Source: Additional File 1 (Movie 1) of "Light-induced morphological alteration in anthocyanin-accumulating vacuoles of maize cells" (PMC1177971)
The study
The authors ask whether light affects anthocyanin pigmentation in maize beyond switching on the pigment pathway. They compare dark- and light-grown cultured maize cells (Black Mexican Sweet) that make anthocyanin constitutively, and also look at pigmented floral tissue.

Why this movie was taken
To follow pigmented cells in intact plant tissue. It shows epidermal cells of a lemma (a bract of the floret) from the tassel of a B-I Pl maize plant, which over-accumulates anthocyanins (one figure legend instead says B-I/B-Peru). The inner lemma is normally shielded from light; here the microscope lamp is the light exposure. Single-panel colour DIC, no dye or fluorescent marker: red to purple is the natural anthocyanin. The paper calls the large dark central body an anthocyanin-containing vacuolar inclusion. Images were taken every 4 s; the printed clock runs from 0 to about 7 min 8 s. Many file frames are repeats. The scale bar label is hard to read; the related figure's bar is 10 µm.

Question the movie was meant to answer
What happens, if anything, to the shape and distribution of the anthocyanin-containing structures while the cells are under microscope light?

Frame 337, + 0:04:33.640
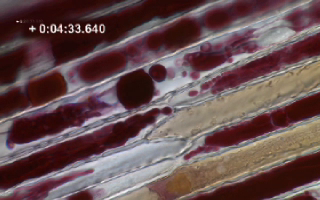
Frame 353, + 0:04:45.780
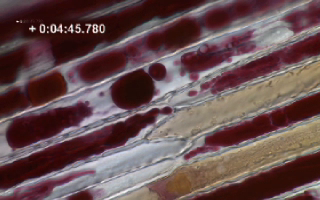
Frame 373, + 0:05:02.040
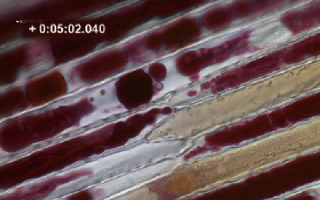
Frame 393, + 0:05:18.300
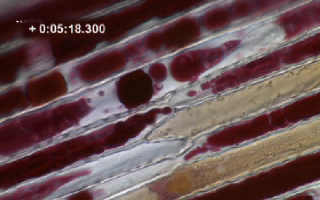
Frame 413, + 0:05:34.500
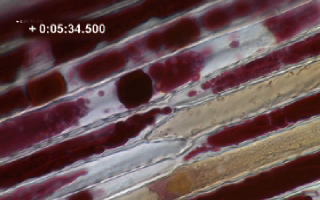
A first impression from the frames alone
The disturbance spreads one way along the cell while the contents move the opposite way. Frames show an order in space. The cluster coalesces by 4:33 and the inclusion bulges at about 4:37-4:49. The elongated body consolidates from about 4:45-5:02, and the far mass moves clearly from about 5:00-5:18. Onset therefore travels from the cluster end toward the far mass, while the cluster's outer edge, the elongated body and the far mass all move back toward the cluster end. Inference: this pattern resembles a decompression wave, in which volume or pressure is lost at or beyond the cluster end and material behind is drawn in progressively. A calcium or contractile wave, or chained fusion, could give the same order. The notes give the sequence but not the opposed directions of onset and flow, which could separate local fusion from a cell-wide pressure event.

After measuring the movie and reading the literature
Pigment bodies fuse in sequence, mostly drifting one way
In one maize bract cell, seen once, pigment-filled bodies began to fuse on one side of the view, the rest of the cell responded within seconds, and most material then slid toward the starting side; what drove this was not tested.

This is one event in one cell of one movie. The tests that would decide its cause, a second event, both end walls in view and a pressure, calcium or membrane-integrity readout, cannot be run here. Cause is therefore untested.

The maize lemma cell holds many red bodies and was filmed under microscope light. The first reader saw a disturbance travel from a grape-like cluster toward a far pigmented mass while contents moved the other way.

Part of that holds. Nothing changes at 263 s; at 267 s the cluster changes strongly. First clear displacement is at 267 s for the cluster's outer edge, 272 s for both edges of the elongated body and 280 s for the far mass. Between 259 and 280 s, 100 of 167 tracked patches move toward the cluster end, 64 stay and 3 move away; in a quiet period 0 of 175 move.

Part does not. The lag is about 13 s for first displacement, and at half of the movement reached by 292 s the body is ahead of the cluster edge, so a travelling wave is not established. The companion, beyond the inclusion, responds in the same image as the cluster. Nor do all contents move one way: the inclusion's edge bulges and returns, and later 19 of 170 and 13 of 100 patches move away.

I favour chained fusion, rounding and swelling in a narrow, hydraulically coupled cell. Large steps coincide with visible rounding or merging, and the fused left body grows and pales. Against this, the strong bias in direction and the far mass's 70-pixel travel are not explained by fusion alone. Pressure loss is not excluded: at onset even the left gap moved toward the cluster end, 13 of 13 patches, though that movement stopped or partly reversed within about 20 s. Wall position was too insensitive to help.

Internal motion on the cell's right side had fallen to about half well before the event, and less elsewhere in the cell; 3 of 10 areas outside fell slightly. With the abrupt late pinking, this allows a failing cell, but viability was not tested.

The paper reports rapid fusion and pigment spread in this same cell, without order, direction or timing along it (Figs 6, 8, 9 and 10 opened). Vacuole fusion before rupture is known in rice aleurone. What is left as new is a measured order and majority direction in a single cell, a modest detail of a known kind of event.

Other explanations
1. Decompression, volume lost at or beyond the cluster end: about 20%, raised after the retest.
For: nearly simultaneous start; at onset 13 of 13 patches in the left gap and 8 of 8 on the inclusion edge moved toward the cluster end, so material left of the inclusion did move at first, which goes against my earlier argument.
Against: this stops or partly reverses by 276-300 s (left gap 3 toward, 10 still, 4 away; inclusion edge 0 toward, 4 of 6 away); at 308-341 s 14 of 20 left-gap patches are still while right-hand material travels 10-17 px; the left body grows in view. Left-gap patches may follow retracting strands of the cluster, and still ones may be attached to the cell edge, so neither settles it. Side walls: upper shift no more than 0.5 px before and after, lower fit unreliable; too insensitive to exclude pressure loss.

2. Injury or death by light or mounting, with tonoplast failure first: about 15%, and compatible with the favoured account.
For: earlier fall in motion; abrupt pinking of the left gap at 349-353 s and right clear zone at 385-389 s.
Against: no viability dye; the fall is strong only on the right, whereas the event starts on the left (cluster 0.74); some areas outside the cell fell slightly too.

3. Calcium, contractile or cytoskeletal wave: about 5%; nothing here reports it, and half-way times are not in spatial order.

4. Push from an expanding clear compartment at the right end: about 4%. Clear space appears behind the far mass, but the far mass starts last.

5. Imaging artefact: about 1%. 0 of 175 patches move in the quiet period; drift does not match.

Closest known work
Nearest opened: PMC1177971, the source: same cell, same rapid fusion and pigment spread. Left as new: only the measured start, order, lag and majority direction in this one cell.

PMC5259747 (opened, a check, passages): rice aleurone, small vacuoles fuse to a large one that ruptures and the cell dies. Same kind of sequence; different tissue and time scale; no spatial order in passages read.

PMC3466136 (opened, a check, passages): lace plant cell death, vacuole swelling, tonoplast rupture, then membrane collapse about 20 min later. Similar late steps; there motion stops after rupture, here it falls before fusion.

PMC1781452 (opened, a check, passages): lisianthus inclusions; cites the source for light promoting fusion of anthocyanin vesicles; no directional live data in passages read.

PMC5387179 (opened, a check, passages): chemistry of inclusions; notes anthocyanoplasts can fuse.

Abstract only: PMC5181587 (vacuole fusion after wortmannin), PMC4844282 (plasmolysis). Ten searches at most; none returned a pressure wave in such a cell.

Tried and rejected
A slow travelling wave: weakened, since half-way times are not in spatial order. No flow left of the inclusion: withdrawn for the first 20 s. A fall in motion confined to this cell: narrowed, since 3 of 10 outside areas fell slightly. The far mass starting at 272 s by z score: dropped, because its quiet maximum is as high. Drift, repeated frames and image jumps near 38 s and 205 s: do not coincide with the event. Side-wall shift as a pressure test: not decisive. Trailing edge of the far mass: too noisy. Automatic tracking of the cluster's inner edge failed. Pigment mass balance not attempted: dark bodies saturate and the cell leaves the view.

